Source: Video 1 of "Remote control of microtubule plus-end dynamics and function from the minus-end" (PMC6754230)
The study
The authors use live imaging, mutants and mathematical modelling in Saccharomyces cerevisiae to ask how the kinesin motors Kip2 and Kip3 are distributed along cytoplasmic microtubules. These microtubules grow from the spindle pole bodies (SPBs, the yeast centrosomes), with their minus-ends at the SPB.

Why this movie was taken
It is a fast time-lapse of Kip2 in a living preanaphase cell, with otherwise normal Kip2 tagged at its own gene with three superfolder GFPs (Kip2-3xsfGFP). According to the text, Spc72-GFP marks the SPBs in this series; both labels are green fluorescent, so colour cannot separate them. Single panel, shown in grey. Spinning-disk microscopy, 17 z-sections 0.24 µm apart, probably shown as a sum projection. 80 time points, one every 1.07 s (about 85 s in all), played about 3 times faster than real time; the file repeats frames. No clock is printed. Scale bar (white, top left) 2 µm.

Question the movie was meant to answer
Where is the Kip2 signal in the cell, and how does it change over time?

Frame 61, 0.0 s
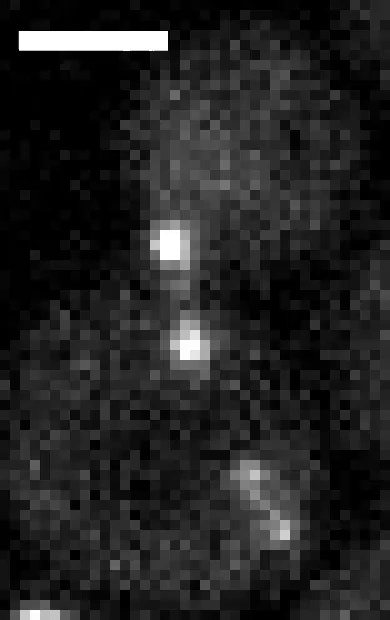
This budding yeast cell is positioning its preanaphase spindle with cytoplasmic microtubules, which grow from the SPBs and probe the cortex of bud and mother. From other work, Kip2 is a plus-end-directed kinesin that promotes microtubule growth, limits catastrophe and helps carry Bik1, dynein and Kar9 to the tip (PMC4657329). Dynein can then be delivered to the cortex to pull the spindle, while Kar9 links the tip to myosin and actin cables. The movie asks where Kip2 sits between minus- and plus-end, and whether it moves along the lattice within seconds.

The larger compartment is probably the mother and the smaller one the bud. The brightest focus lies near the bud neck, about 1.4 µm from a second bright focus just inside the mother, with weak signal between them. I read this as a bud-directed microtubule with Kip2 concentrated at its plus-end, its lattice sparsely occupied and its SPB in the mother. Deeper in the mother, a fainter rod about 0.9 µm long may be a second microtubule from the other SPB. The largely dark gap of about 1.9 µm between the presumed SPBs would then hold the spindle, inside the nucleus.

Spc72 and Kip2 share one signal, so the two bright foci could instead be the SPBs themselves; motion and length changes should help decide. Diffuse cytoplasmic haze probably includes soluble Kip2.

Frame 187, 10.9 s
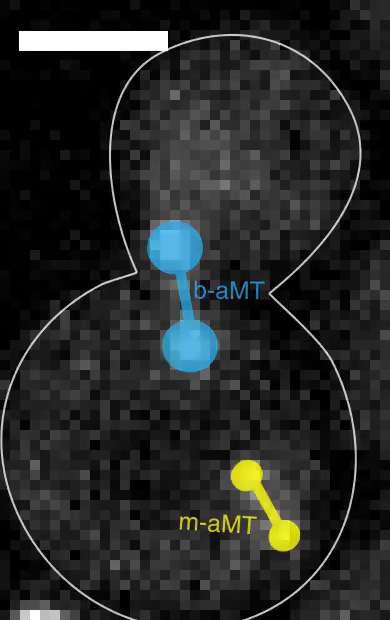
The cell shows no new behaviour here: the first time point is held while the authors add outlines and labels, with even the camera noise unchanged beneath them. The stillness therefore says nothing about microtubule dynamics or Kip2 movement, and no experimental time has passed.

The authors' drawing identifies one bud-directed cytoplasmic microtubule (b-aMT) and one in the mother (m-aMT), each spanning two foci. That supports the earlier layout and weakens the alternative that the two bright foci are the two SPBs. The outer focus of the bud-directed microtubule lies about 0.4 µm inside the bud outline, so its presumed plus-end has already passed through the neck.

Both ends of the bud-directed microtubule are brighter than those of the mother one. This probably reflects more Kip2 on the bud-directed microtubule, although unequal Spc72 could contribute at the SPBs. In other work, Kar9 also becomes asymmetric, binding mainly the microtubules of the old, bud-directed pole, where it helps align the spindle through Myo2 (PMC7895971).

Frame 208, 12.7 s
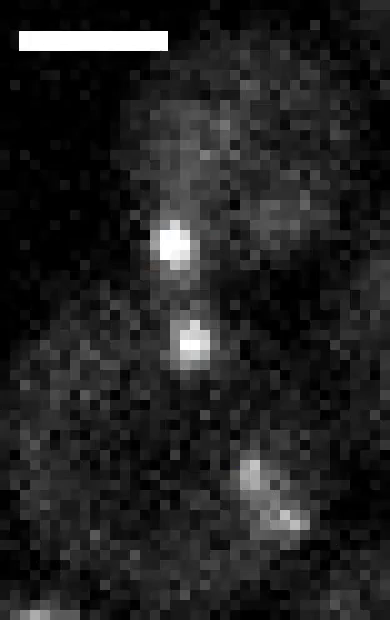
With the labels gone and live recording resumed, the bud-directed microtubule holds its arrangement across the first real step of about 1 s. Its presumed plus-end stays just inside the bud, about 1.4 µm from its SPB, with Kip2 still concentrated at the tip and little on the lattice between. The tip focus therefore outlasts a single time point, which fits a maintained pool of Kip2, although this cannot show whether the same motors stay or arriving ones replace those lost. The SPB focus is essentially unchanged, so no loading or loss there is evident yet.

The mother microtubule has perhaps swung slightly, by less than 10°, toward the side cortex, while its inner end and its length of about 0.9 µm barely change. If real, that suggests pivoting at the SPB rather than growth or shrinkage, but the shift is close to one pixel. Its signal is more even along its length than on the bud-directed microtubule, so Kip2 there is less confined to the tip.

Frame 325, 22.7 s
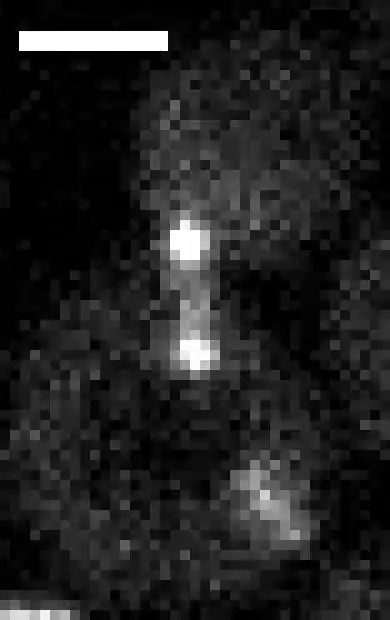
Kip2 is probably travelling along the bud-directed microtubule from SPB to plus-end. At 12.7 s the lattice was almost empty. By 16-18 s, signal extends from the SPB focus toward the bud, by 21 s a diffuse patch lies about 0.5-0.6 µm from the SPB, and by 22 s the signal reaches about 0.7 µm, with weaker signal bridging to the tip. This front advances at roughly 2-4 µm/min, slower than the 6.7 ± 2.3 µm/min measured for single Kip2-3xsfGFP speckles in other work (PMC10130750), so it probably blends several overlapping motors. The order suggests motors starting near the minus-end, though binding along the lattice remains possible. The sparse lattice of the first time points was therefore a moment, not a fixed state.

The tip focus stays bright, as expected if arriving motors balance departures. The microtubule measures about 1.5 µm, up from 1.4; this may be slow growth, but is barely one pixel.

The mother microtubule swings by about 20-25° around 18 s and returns within 2 s. Its signal favours the SPB-side end until about 20 s, then spreads outward and brightens, which hints at similar traffic. It measures 0.8-0.9 µm until 20 s and about 1.0 µm afterwards, partly because its outer half is now better marked.

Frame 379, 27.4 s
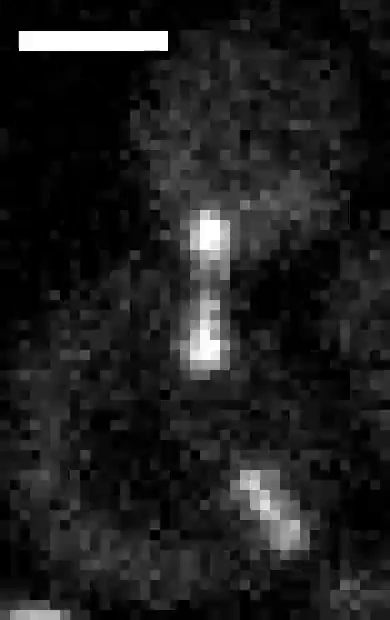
A second load of Kip2 is probably leaving the SPB along the bud-directed microtubule. Signal bridges most of the lattice until about 25 s, then thins on the tip-side half. Over the last two seconds it strengthens on the SPB-side third, reaching roughly 0.5 µm from the SPB. That fits one group of motors reaching the plus-end while another starts behind it, supporting the earlier reading of traffic from SPB to tip. This new patch has barely advanced yet, so local binding or overlapping motors could also explain it.

The tip keeps its Kip2 pool, although it looks slightly dimmer at the end, so any arrivals are not visibly enlarging it. The microtubule stays at 1.5-1.6 µm. Its plus-end swings sideways by about 0.3 µm and reverses within a second, so this is pivoting rather than a sustained pull. In other wild-type cells such pivoting is largely driven by Kar9 and myosin (PMC3983083), so thermal motion need not be the main cause.

The mother microtubule holds a length of about 1.0-1.1 µm. Its Kip2 now fills the lattice, with the excess no longer at the SPB end, which fits outward movement.

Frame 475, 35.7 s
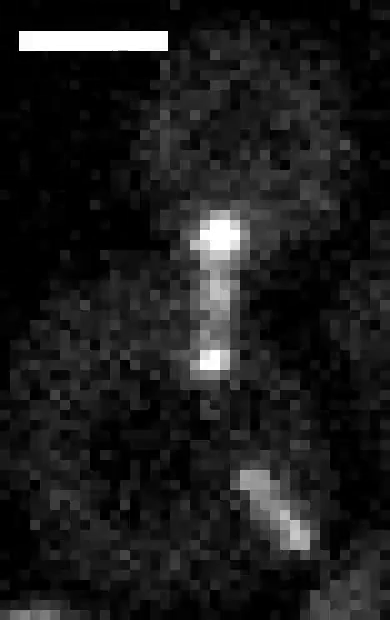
Kip2 now moves as a distinct group along the bud-directed microtubule, which strengthens the case for traffic from SPB to plus-end. Until about 31 s, motors form a taper continuous with the SPB focus. By 34 s, a patch separates about 0.65 µm from the SPB, and it now sits about 0.9 µm out, with weaker signal behind it. That is several µm/min, close to known Kip2 walking. Motors binding at random along the lattice would be unlikely to produce this order. The SPB focus becomes more compact as the patch leaves, so part of its earlier signal was probably Kip2, with Spc72 remaining.

The plus-end pool is brighter than at 27.4 s, but it recovered before this patch could arrive, so an earlier group or flicker is likelier. The microtubule now measures about 1.6-1.7 µm, probably through modest growth, although Kip2's departure also shifts the apparent SPB centre.

The mother microtubule stays near 1 µm, and its Kip2 more often favours the outer end, hinting at weaker plus-end accumulation.

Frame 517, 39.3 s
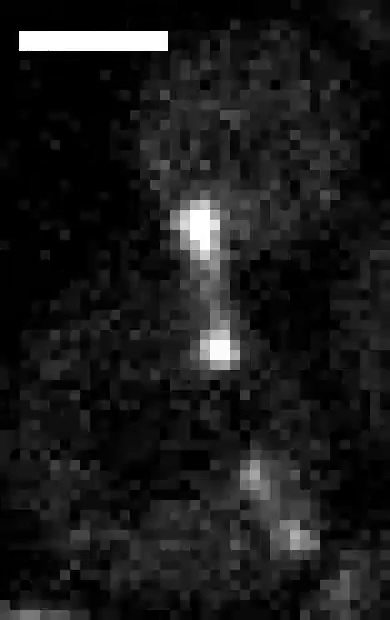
Kip2 probably completes a run to the plus-end of the bud-directed microtubule. The patch that lay about 0.9 µm from the SPB moves to about 1.1 µm, then 1.2-1.3 µm, until it abuts the tip focus. That focus is now elongated back along the microtubule, and the lattice behind it is dim. Taking the real 1.07 s between time points, this last stretch covers 5-6 µm/min and the whole run since about 32 s averages nearly 7 µm/min, matching the 6.7 ± 2.3 µm/min measured for Kip2 speckles in other work (PMC10130750). The order fits motors being delivered to the tip pool. The tip is too bright in this display to show whether the pool grew or losses offset the arrivals.

The microtubule stays near 1.75 µm, so this delivery brings no visible growth within seconds. It tilts by about 10°, with its plus-end swinging about 0.3 µm to the side, through myosin or dynein at the tip or thermal motion.

The mother microtubule also keeps its length, but its signal drops by about a quarter at 36.5 s and thins in the middle, leaving faint foci at both ends. The inner one probably includes Spc72 and the outer one Kip2. Its outer end does not brighten, so motor loss or a shift in focus could explain this as well as tip delivery.

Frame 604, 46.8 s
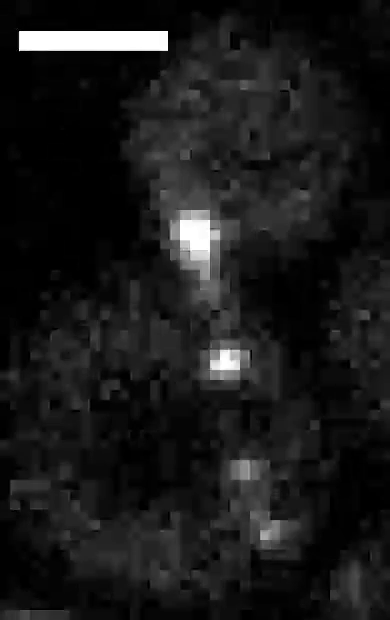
Kip2 probably repeats its run from SPB to plus-end on the bud-directed microtubule, this time as a weak, longer stream rather than a compact patch. By about 42 s, motors bridge the lattice from SPB to tip. The lattice then clears from the SPB side: the rear edge of the signal lies about 0.5 µm from the SPB at 43 s and 0.7-0.8 µm by 44-47 s, and what remains is a taper trailing from the tip. Motors falling off everywhere would dim the whole lattice, so the ordered clearing favours walking. Its slow finish probably reflects stragglers or crowding behind the tip.

The SPB focus becomes smaller as the stream leaves, again suggesting uneven loading. The tip keeps its pool and the microtubule stays near 1.75 µm, so this traffic accompanies no visible growth.

The spindle also shifts: the bud-side SPB moves about 0.1 µm away from the bud and 0.2 µm sideways as its microtubule tilts by about 13°, and the projected SPB separation falls from about 1.65 to 1.4 µm. Spindle tilting out of the focal plane could explain this as well as shortening.

The mother microtubule swings inward by 10-15° and measures 0.75-1.0 µm, so any shortening is small.

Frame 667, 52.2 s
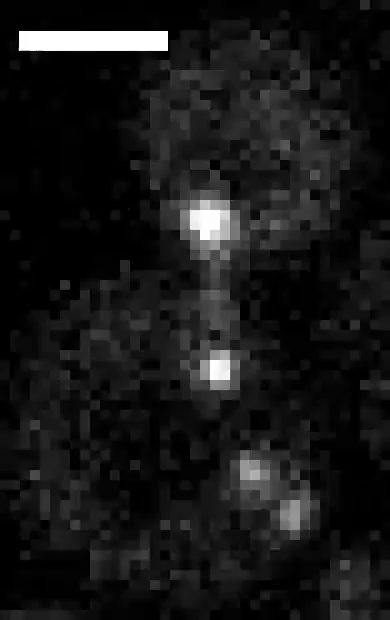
The bud-directed microtubule has probably grown while Kip2 remained concentrated at its plus-end. Its length rises steadily from about 1.8 to 2.0 µm, and the tip moves farther into the bud. This is the clearest elongation so far, at roughly 2 µm/min, although swinging into the focal plane could add apparent length in a sum projection. Kip2's known growth-promoting role fits, but Kip2 was equally concentrated at the tip when length was steady, so its presence alone does not explain the timing.

Kip2 enters the lattice again from the SPB side. From about 49 to 51 s, a faint patch lingers 0.7-0.9 µm from the SPB, then reaches about 1.0 µm and spreads into diffuse signal toward the tip. This is less clearly a run than earlier groups; pausing, overlapping motors or local binding are all possible.

The mother microtubule pivots by 20-30° toward the side cortex and measures about 0.8 µm. Shortening or tilt could explain that small decrease. Its outer end keeps a Kip2 focus, again suggesting weaker plus-end accumulation.

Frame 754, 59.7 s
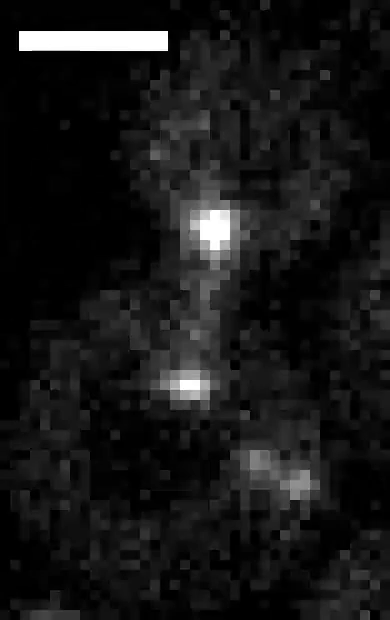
The bud-directed microtubule and spindle swing together. Until about 57 s the bud-side SPB drifts one way, then sweeps back sideways by 0.6-0.7 µm within about 3 s, some 0.5 µm of it in the last time point, while the Kip2-rich tip moves about 0.2 µm the opposite way. The microtubule stays nearly straight and turns about a point near the neck, which probably acts as a loose fulcrum. The projected distance between SPBs, about 1.4 µm at the start, stays at 1.2-1.3 µm during the sweep, so the spindle rotates without lengthening. The SPB also ends about 0.2 µm farther from the bud while the tip does not advance, arguing against a simple dynein pull toward the bud. Growth against an unresolved part of the cortex could push the SPB back; myosin-driven or thermal swinging, or release from the cortex, are also possible. Its sideways smear probably reflects motion during the z-stack.

Kip2 keeps its tip pool and weakly occupies much of the lattice, but no single run stands out, probably because motors overlap. The microtubule measures 2.0-2.1 µm, so the earlier elongation persists but slows.

The mother microtubule measures about 0.7 µm, suggesting slight shortening or tilt; its outer Kip2 focus flickers.

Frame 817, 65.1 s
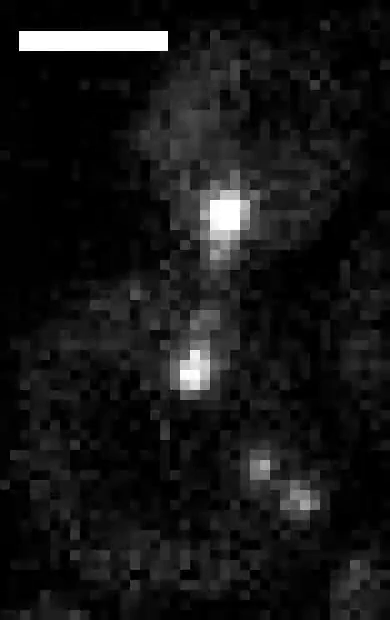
The bud-directed microtubule and its SPB probably move together toward the bud as the spindle turns. The SPB first drifts another 0.2 µm sideways and stalls. The mother-side SPB meanwhile moves 0.2-0.3 µm budward and to the side within a second, and the projected SPB separation rises from about 1.3 to 1.5 µm; the spindle is rotating as a unit. After 63 s the bud-side SPB swings back about 0.2 µm, and both it and the Kip2-rich tip shift some 0.2 µm budward. The microtubule keeps its length near 2.1-2.2 µm, so growth does not explain this shift. A brief pull from the bud would fit, but the mother-side SPB moves about as far away from the bud, so rotation by other forces is equally possible.

Kip2 traffic is again unsynchronised. As motors thin from the lattice, a weak patch lingers about 0.7 µm from the SPB from 62 s onward, while signal behind the tip contracts toward it. Pausing, or new motors replacing those that leave, could hold the patch there. The SPB signal finally stretches budward, perhaps as another group loads.

The mother microtubule swings by about 30° and back around 60.5 s. It remains near 0.7 µm, with faint foci at both ends.

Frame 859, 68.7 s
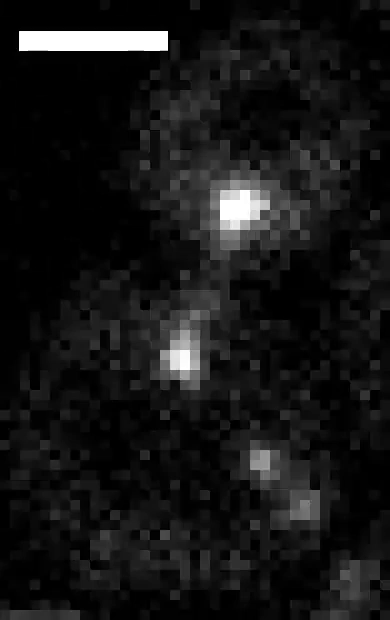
Kip2 near the SPB of the bud-directed microtubule holds its pattern rather than making a new run. The signal that stretched budward at 65.1 s remains a taper reaching roughly 0.7-0.9 µm from the SPB, with little Kip2 beyond it. Its front does not advance over these seconds, so motors may be pausing, or new ones may be replacing those that leave or detach. The SPB focus brightens at 66 s and dims one time point later; this could be loading, or only a shift in focus. The bright tip pool persists, and what sits just behind it merges with it.

The microtubule stays near 2.15-2.2 µm but turns by about 10°. Its SPB shifts 0.25 µm sideways and budward, mostly after 67 s, as the tip swings 0.2 µm the opposite way, again suggesting pivoting near the neck. The tip focus finally widens sideways, through motion during the z-stack or sliding at the cortex.

The other SPB hardly moves, so the projected SPB separation rises from about 1.5 to 1.7 µm. Spindle tilting could produce this, as could slight stretching; it does not establish anaphase. The mother microtubule measures 0.65-0.9 µm, with no growth beyond this scatter.

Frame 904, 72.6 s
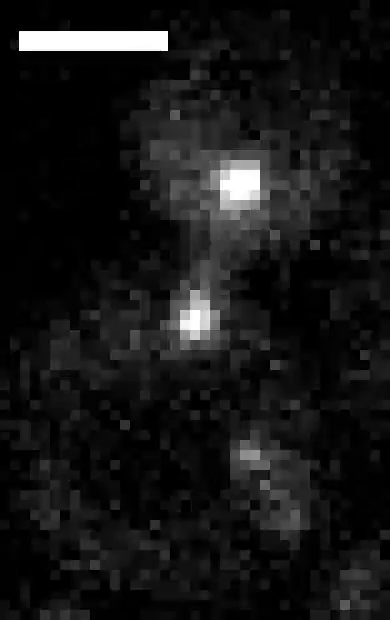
The bud-directed microtubule and its SPB jump toward the bud. Until about 71 s the SPB barely moves. It then advances about 0.5 µm, mostly budward, over two time points, some 0.4 µm of it in the last one, while the Kip2-rich tip moves about 0.4 µm deeper into the bud. The cell outline stays still. Growth against the bud cortex would push the SPB back, so a force toward the bud is likely. The last step, about 0.4 µm/s, is faster than the 0.13 µm/s of single yeast dynein motors in vitro (PMC5732302), so steady dynein sliding alone fits poorly; a fast Kar9-myosin pull, or release of strain, are possible. Rapid budward steps of this kind occur in other wild-type cells (PMC3983083). The other SPB follows by only 0.1-0.2 µm. SPB separation, already near 1.85 µm by 70 s, ends at about 1.9 µm.

The microtubule's projected length falls from 2.2 to 1.9 µm, mostly in the last second. That is too fast for ordinary depolymerisation, so tilting or bending probably contributes.

Kip2 keeps its tip pool. The SPB-side taper strengthens briefly at 71.5 s, but the lattice dims as the microtubule jumps, so continued loading is uncertain.

The mother microtubule tilts toward the side cortex, then swings back by about 30° and measures about 1 µm, with Kip2 along its length.

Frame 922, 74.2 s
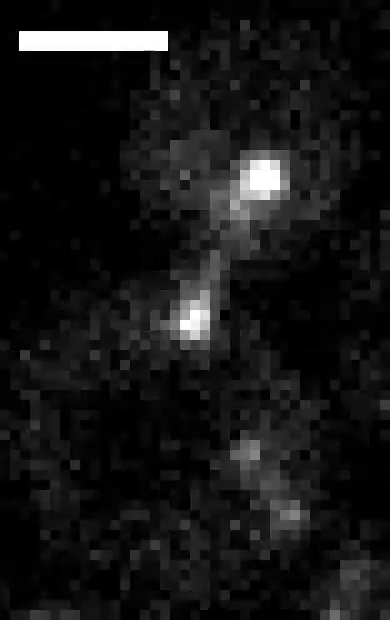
The budward movement does not visibly continue, and the bud-directed microtubule now pivots about its SPB. Its Kip2-rich plus-end moves about 0.3 µm sideways in the bud in a single time point, while both SPBs stay put and their separation remains near 1.9 µm. The tip may have been carried along the cortex or released from it, or it may have swung thermally. The microtubule's projected length recovers from about 1.9 to 2.15 µm, too fast for ordinary growth. This supports tilting or bending, rather than depolymerisation, as the main cause of the earlier shortening.

Kip2 now occupies the lattice more clearly, with a patch about 0.5 µm behind the tip and a tail extending some 0.8 µm from the SPB. That fits one group nearing the tip pool while another follows, although one time point cannot show their movement.

The mother microtubule stays about 1.1 µm long. Its outer end shows a clearer focus, consistent with weak Kip2 accumulation there, or flicker.

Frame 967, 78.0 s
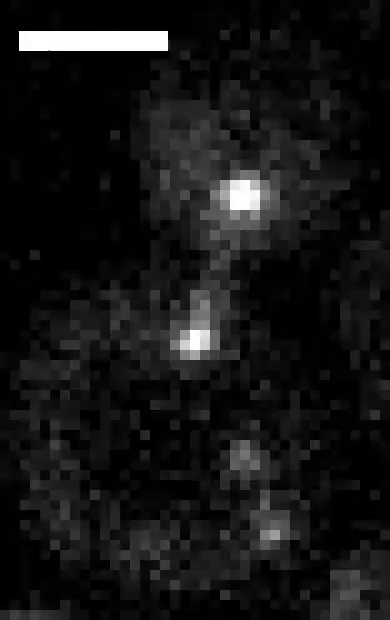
The bud-directed microtubule loses part of its budward gain, probably because the force that moved it has eased. Its SPB slips back about 0.25 µm toward the mother by 76 s, most of it by 75 s, then stays there. The Kip2-rich tip withdraws too, reaching about 0.4 µm back by 76 s before partly returning. In other wild-type cells, rapid budward spindle movements are likewise sometimes followed by similar retractions (PMC3983083). The other SPB barely moves, so the SPB separation falls from 1.9 to about 1.65-1.75 µm. This reversal argues that the earlier widening was tilting or elastic strain rather than anaphase. The microtubule's projected length dips to about 1.9 µm and recovers to 2.1 µm, again too fast for ordinary growth and so probably tilt or bending.

Kip2 probably completes the delivery suggested at 74.2 s: by 76 s the patch merges with the tip and leaves a dim gap mid-lattice. A following tail stays on the SPB side, reaching 0.5-0.7 µm, and the gap begins to fill only faintly by 78 s.

The mother microtubule pivots about 15° inward at about 1.0-1.1 µm, keeping a faint outer Kip2 focus.

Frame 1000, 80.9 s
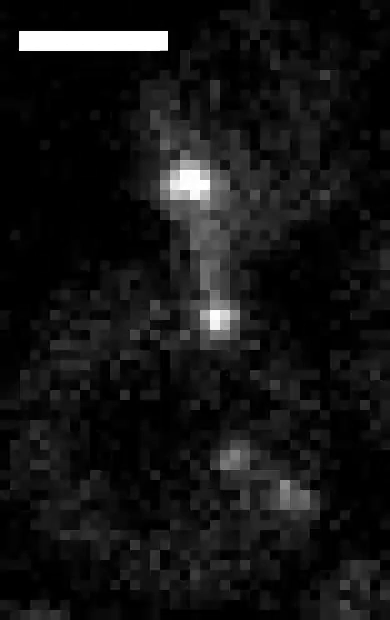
The bud-directed microtubule turns by about 30° about a point near the neck, and its SPB advances budward again. After 79 s the SPB moves about 0.3 µm toward the bud and 0.4 µm sideways; the Kip2-rich tip sweeps about 0.7 µm the opposite way, nearly 0.6 µm of it in the last time point. That is several times faster than single yeast dynein walks in vitro (PMC5732302), so dynein sliding along the bud cortex is unlikely to drive the sweep by itself. Kar9-myosin, which drives much pivoting in other wild-type cells (PMC3983083), release from the cortex or passive swinging fit better, but no cortical contact is resolved. The mother SPB barely follows, so the separation returns to about 1.85 µm, another reversible change rather than clear anaphase. Projected length falls from 2.05 to about 1.9 µm, within the earlier tilt-related fluctuations.

Kip2 probably streams tipward: the tail near the SPB spreads by 79 s to bridge the lattice, and by the end the SPB focus is more compact while signal fills the lattice toward the tip. Motors overlap too much to follow one group.

The mother microtubule pivots 35-40° toward the side cortex, at about 1.0-1.1 µm, keeping its weak outer Kip2 focus.

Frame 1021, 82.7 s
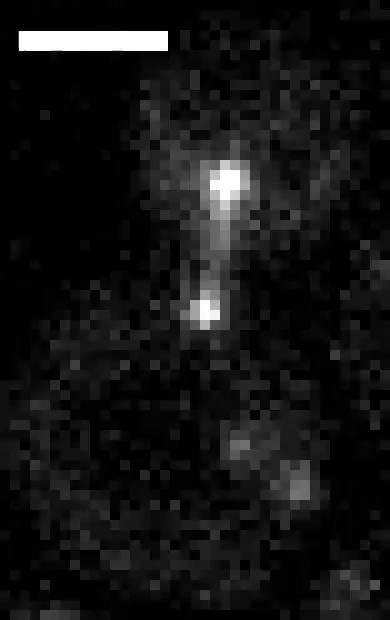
The bud-directed microtubule swings back by about 20° around a point near the neck, largely undoing the turn seen at 80.9 s. Its Kip2-rich tip moves about 0.5 µm sideways, mostly in the first time point, and its SPB moves 0.2 µm the opposite way. Such a quick reversal argues against sustained dynein sliding and favours fast pivoting, by myosin or passively, or release from the cortex. The SPBs shift 0.1-0.2 µm budward and stay near 1.8 µm apart. Projected length falls to about 1.8 µm; tilt could explain this, but some shortening is possible.

The tip pool dims and broadens at 81.8 s, then is bright again one time point later, so this probably reflects motion during the z-stack rather than Kip2 loss. Lattice signal first thins on the SPB side and gathers into a taper behind the tip, consistent with a stream finishing its run.

The mother microtubule stops pivoting and stays near 1 µm, keeping its weak outer Kip2 focus.

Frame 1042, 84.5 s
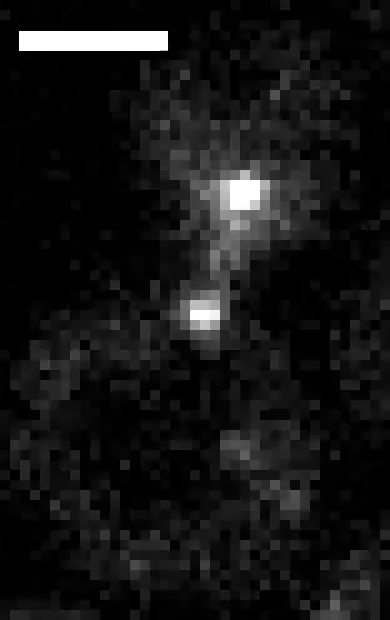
The bud-directed microtubule pivots again near its SPB and is probably shorter than a few seconds ago. In the last time point, its Kip2-rich tip moves about 0.2 µm sideways and back toward the neck, turning the microtubule by 7-8°, while its SPB barely shifts. Projected length stays near 1.7 µm, after falling from about 2.1 µm over some 7 s, roughly 3 µm/min. Because this drop lasts longer than earlier dips, some depolymerisation is more plausible, though tilt still cannot be excluded. Kip2 remains concentrated at the tip, so any shortening occurs without visible loss of the pool.

Kip2 spreads along more of the lattice by 83.6 s, then becomes diffuse behind the tip, probably through overlapping motors plus motion during the z-stack. This delays or blurs the finish of the stream suggested at 82.7 s.

Both SPBs stay roughly 1.8 µm apart, so anaphase is still not evident. The mother microtubule pivots inward by 10-15° at about 1 µm. It dims along its whole length, SPB end included, so a shift in focus and gradual bleaching explain this better than loss of Kip2 from its outer end.

